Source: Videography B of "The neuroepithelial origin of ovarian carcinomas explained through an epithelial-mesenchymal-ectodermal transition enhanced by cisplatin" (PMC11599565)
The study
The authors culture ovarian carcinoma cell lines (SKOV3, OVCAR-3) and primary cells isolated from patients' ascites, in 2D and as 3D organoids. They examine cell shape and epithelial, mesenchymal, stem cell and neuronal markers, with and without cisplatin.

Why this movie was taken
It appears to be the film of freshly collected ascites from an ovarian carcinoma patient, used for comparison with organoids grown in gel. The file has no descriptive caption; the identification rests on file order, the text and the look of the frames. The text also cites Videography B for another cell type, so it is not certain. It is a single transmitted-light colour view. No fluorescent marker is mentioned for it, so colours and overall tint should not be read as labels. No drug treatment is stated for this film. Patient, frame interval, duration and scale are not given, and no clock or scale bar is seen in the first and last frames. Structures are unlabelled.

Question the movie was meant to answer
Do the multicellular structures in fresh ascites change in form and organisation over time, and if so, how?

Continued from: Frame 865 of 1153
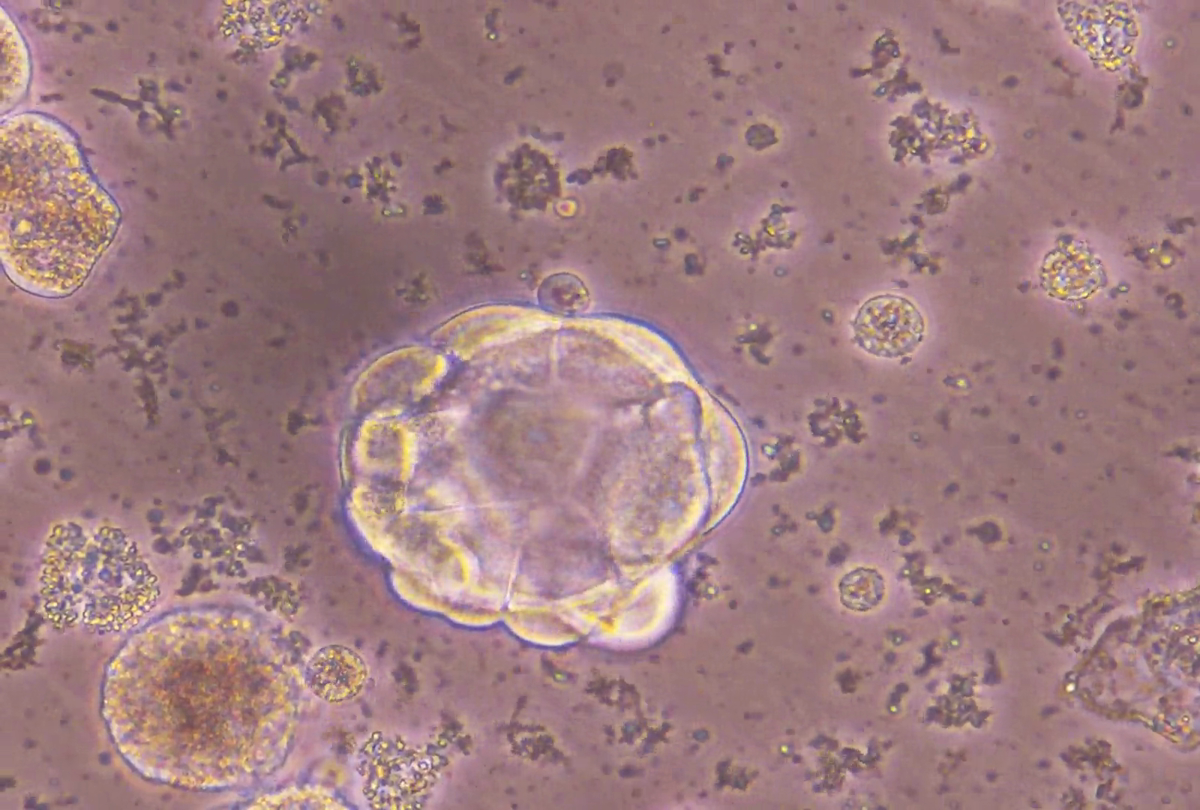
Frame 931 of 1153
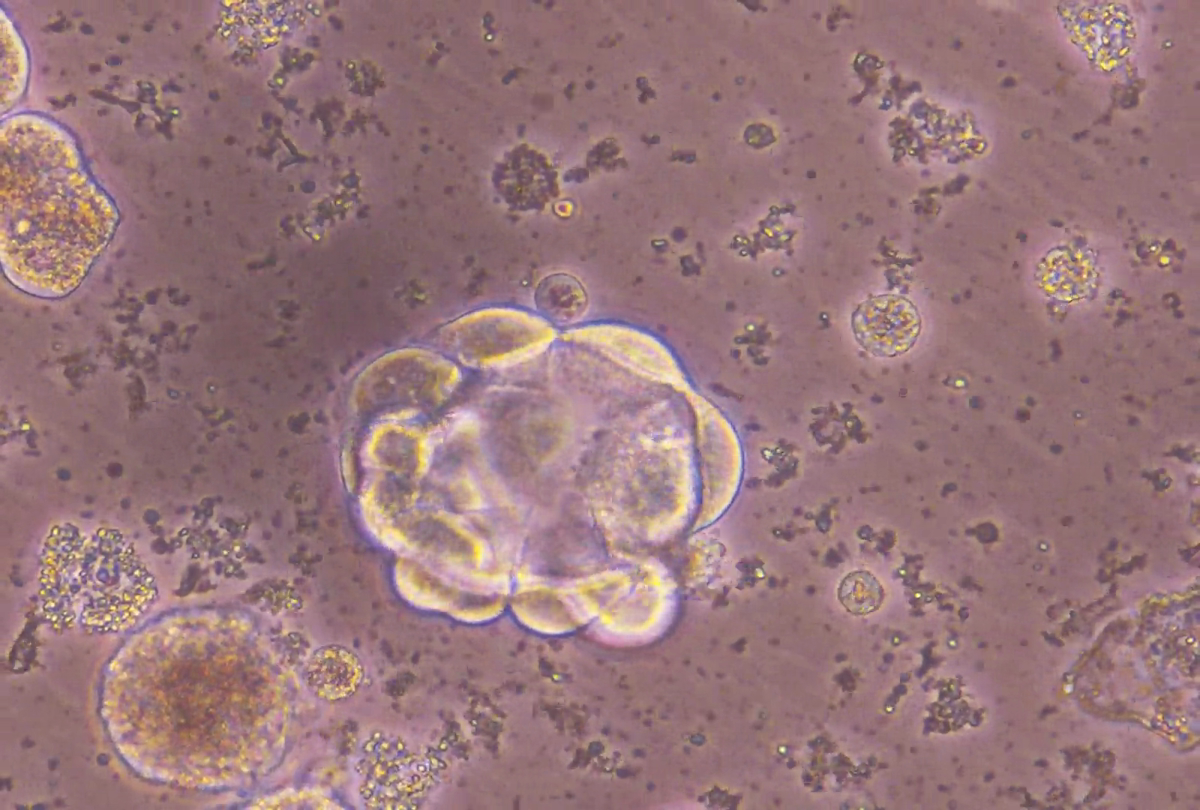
The cyst is shifting from a smooth, stretched shell to a cluster of rounded wall cells, and its wall may be starting to leak. Neighbouring cells bulge outward along much of the rim while the notches between them deepen, and fine straight borders across the sheet fade. An upper wall cell also thickens toward the cavity by roughly half, so the pale centre begins to shrink although the overall size barely falls. Stronger cortical tension with weakening junctions would do this; loss of pressure in the cavity could add to it.

Pale granular material appears outside the cleft between the granular side-wall mass and the dome, then enlarges. Shortly afterwards the mass draws away from its upper corner, leaving a clear, irregular gap, and becomes more compact. The material is probably cytoplasm or cavity contents escaping, which would suggest local rupture or cell death. Its appearance first means that the gap did not release it. No breach is resolved, and drifting debris had just lodged beside the cleft.

The dome stops swelling and retracts slightly, with a brighter ring inside, so extrusion has not advanced. The rim cell remains round and in place.

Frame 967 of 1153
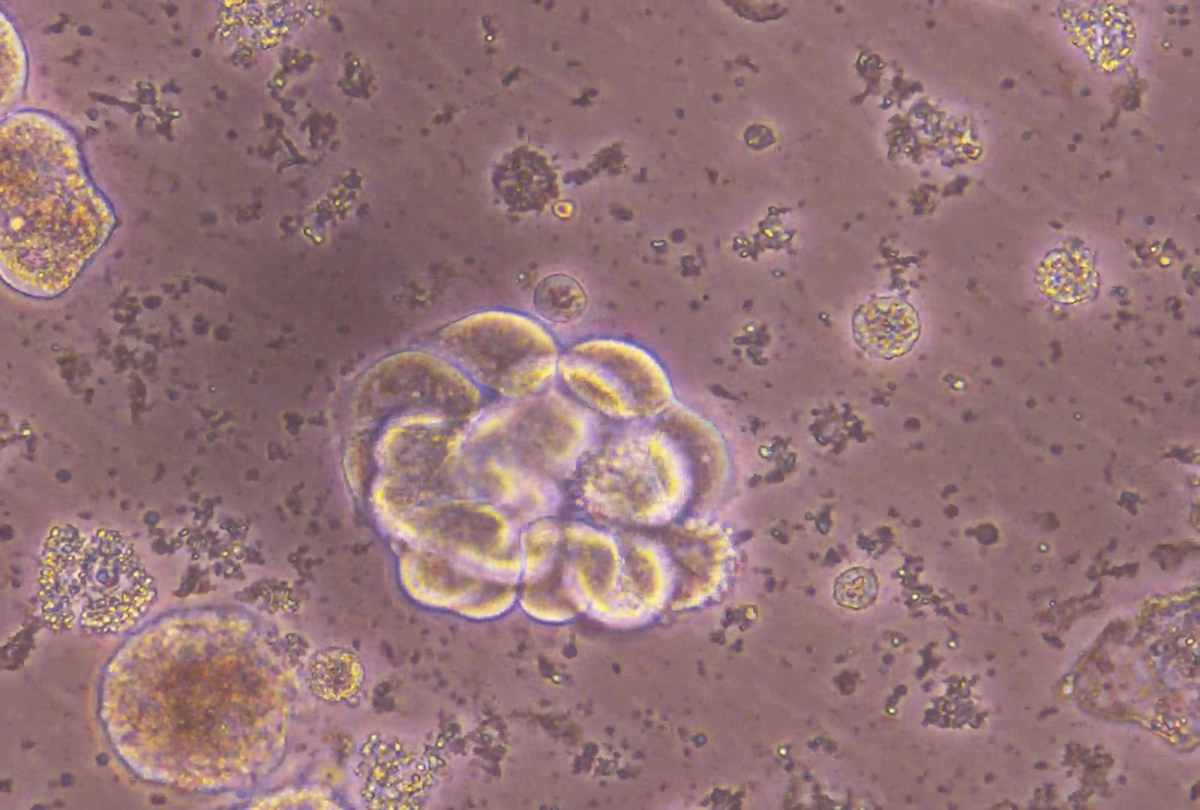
The cyst's cavity is now collapsing: its wall cells thicken inward and round up, turning a thin-walled shell into a cluster of plump cells. The thin upper side-wall cell becomes steadily lens-shaped, rounded profiles crowd in from the lower wall, and the pale centre shrinks much more than the outer outline. Lost cavity pressure, perhaps through a leak, would let stretched cells recoil, and actomyosin contraction with weakening junctions could add to it. In hollow spheroids of another ovarian cancer line, cells likewise change from flat to tall as luminal fluid is lost (PMC12590526).

The granular mass in the side wall keeps shrinking away from the outer wall. Its cavity-facing surface becomes coarse and knobbly, as in blebbing, while a smooth, bright rim shows on its outer side. The curved cell outside it loses brightness and its sharp edge late in the interval, probably because its membrane is failing. The material outside the cleft grows early into a bounded, granular body edged with small beads. That makes simple escaping contents less likely than I suggested; it is probably a blebbing cell bulging or being extruded, still against the cyst. Apoptosis is possible but unproven.

The rim cell does not follow the notch deepening beneath it, which weakens the case for firm attachment.

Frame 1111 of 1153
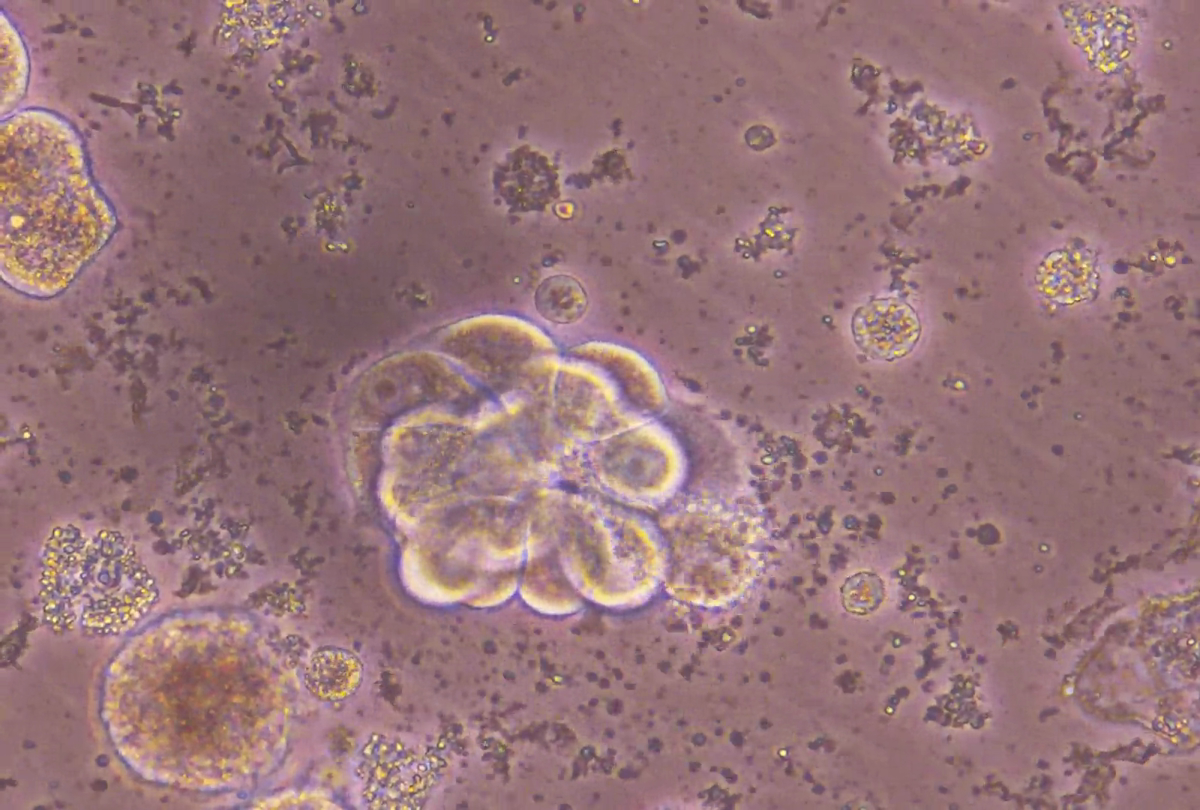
The cyst has turned from a hollow shell into a nearly solid rosette: its rounded wall cells now meet near the centre, and granular cytoplasm replaces most of the pale cavity. Most of this happens early in the interval, then the arrangement holds. Loss of cavity fluid, with elastic recoil and actomyosin contraction, would probably produce this pattern.

The side-wall mass resolves early into two parts separated by a sharp curved border. The outer part swells into a smooth, pale, rounded cell containing a ringed body, probably a nucleus or vacuole. The inner, knobbly part shrinks and breaks into small beads that remain near the centre of the rosette. One cell shedding its blebbing portion, or a healthy cell lying beside a dying one, would fit; the border persists, so the blebs are not simply being taken back in. The curved cell outside completes its fade to a faint, ghost-like layer, probably a lysed cell, although a thin envelope left behind by retraction is possible. A fine line still spans toward it, perhaps a membrane tether.

The beaded cell is pushed further out, enlarging and becoming paler and looser, which suggests extrusion with swelling or breakdown. Small particles accumulate around it; they could be released fragments or drifting debris.

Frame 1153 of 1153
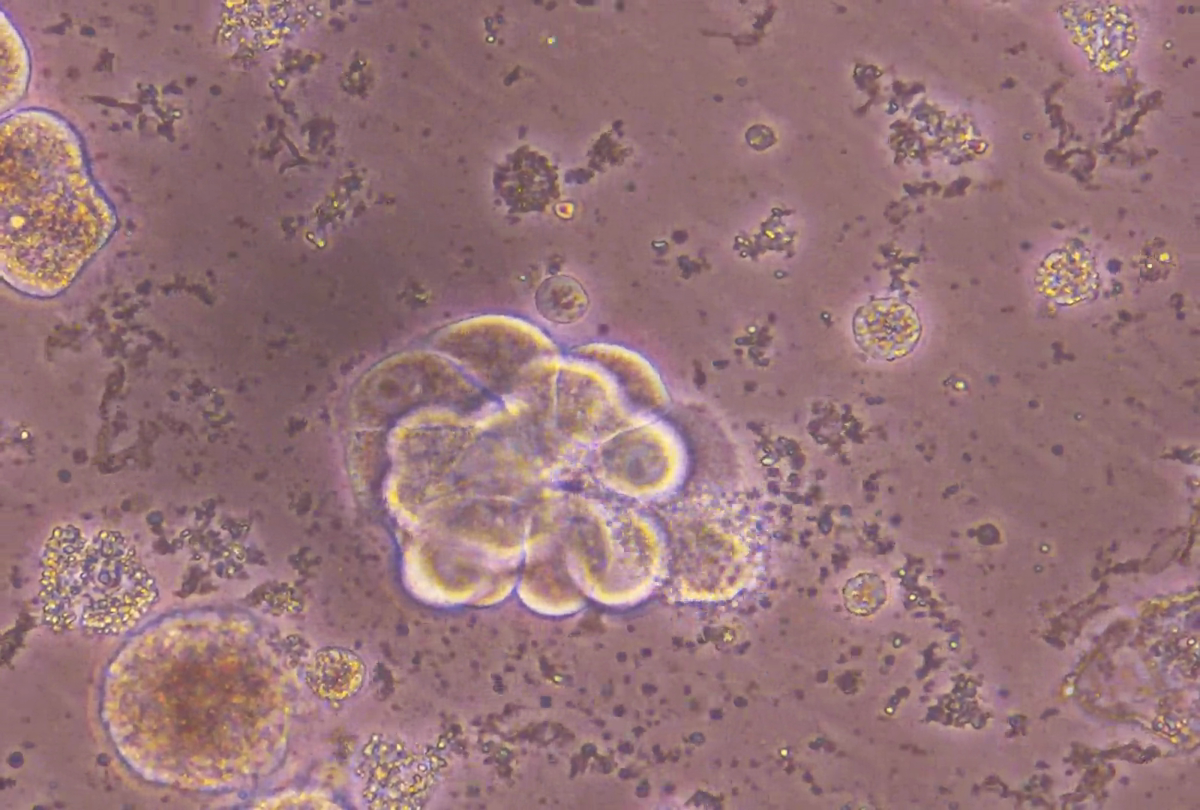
The rosette now mostly holds its form, while the cell at its edge keeps breaking up its surface without detaching. That beaded cell first slumps and narrows, briefly regains a rounder, brighter outline, then ends as a smaller granular core under a loose cap of beads. This back-and-forth suggests actomyosin-driven blebbing, and so a cell that may still have been contractile, rather than the simple swelling I described last time. The beads left around its shrinking core may be shed fragments, as in apoptosis, but some could be drifting debris.

Granules also gather and shift inside the neighbouring domed cell, probably vesicles or particles lying over it. On the opposite side, the outer layer keeps its granules, a fine line across it that was already present, and a ringed body in one part. It therefore probably consists of intact wall cells, unlike the ghost-like layer beside the beaded cell.

The cavity does not reopen. In other ovarian cancer spheroids such collapses recover over hours (PMC12590526), but this film gives no time scale and shows no recovery. Over the film, then, the cyst clearly reorganised into a rosette, without visible division or fusion, while the compact spheroid kept its form and most free bodies mainly drifted.

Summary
The largest body in the ascites is probably a hollow cyst: joined, epithelium-like wall cells stretched around a cavity. Its shape probably depends on cavity pressure, junctions and cortical tension. With no clock, times are frame numbers; each image is held for six frames, so the film has about 193 time points. Until about frame 439 the cyst kept its architecture, and much of its apparent change came from refocusing. From 439 to 727 cell borders became clearer with little change in spacing, and a pocket filled at a junction beside the cavity, while the shell stayed closed. From 727 to 931 wall cells rounded and bulged, notches deepened and a side-wall mass retracted. The cavity shrank fastest between about 930 and 970, and plump cells met near the centre as a rosette that persisted to 1153. Meanwhile one side-wall cell faded to a ghost and a beaded cell at the edge broke up. Cavity leakage, elastic recoil and actomyosin contraction are probable causes, none measured. The compact spheroid kept its form. One small sphere reached its edge by 547 and stayed there without fusing; most other free cells and debris drifted, turned or settled. I saw no clear division or fusion.

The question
The movie answers the question partly. One multicellular structure clearly changed form and organisation: the thin-walled cyst at frame 727 became lobed by 931, lost most of its cavity by about 1000, and was a rosette at 1153. Nearby debris stayed similarly sharp, so refocusing cannot explain this. Change was not general, since the compact spheroid and large neighbouring clusters kept their form. Before 439, focus changes make subtle remodelling uncertain. Other work finds that cavities in spheroids from patient ascites fluctuate in size (PMC8358442), so one collapse need not be a permanent change. The film does not establish cause, cell identity or viability, and one cyst without a time scale cannot show what is typical. It shows reorganisation with local breakdown, not organoid growth.

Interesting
1. The collapse could be one phase of a cycle or a failure. In OVCAR-3 spheroids, cavities lose fluid, flat wall cells become tall, and the cavity later refills (PMC12590526). Here the flat-to-plump change matches, but cells also broke down and the cavity had not reopened by 1153. A junctional pocket that filled by 727 and lost its outline by 865 might mark an early leak, with low confidence because depth shifted. Longer filming with E-cadherin or ZO-1 imaging and fluorescent dextran would decide.

2. Neighbouring cells met different fates. Between 967 and 1051 the side-wall mass resolved into a smooth, rounded cell and a knobbly part that broke into beads, while the beaded cell outside kept fragmenting to 1153. A cell may survive by shedding its blebbing portion, or a dying cell may simply have lain beside an intact one. I am fairly confident of the contrast, not of the mechanism. Membrane labelling of single cells with caspase and membrane-integrity dyes, with and without blebbistatin, would test it.

3. The curved cell on one side of the cyst lost its bright edge between about 950 and 985, during the collapse, and left a faint layer to the end. The layer on the opposite side kept granules and a ringed body, so it is probably intact cells. The ghost could be a lysed cell or part of the basement membrane-like coat described on such spheroids (PMC8358442). I am moderately confident that lysis occurred. A membrane-integrity dye during filming, then laminin and collagen IV staining, would distinguish these.

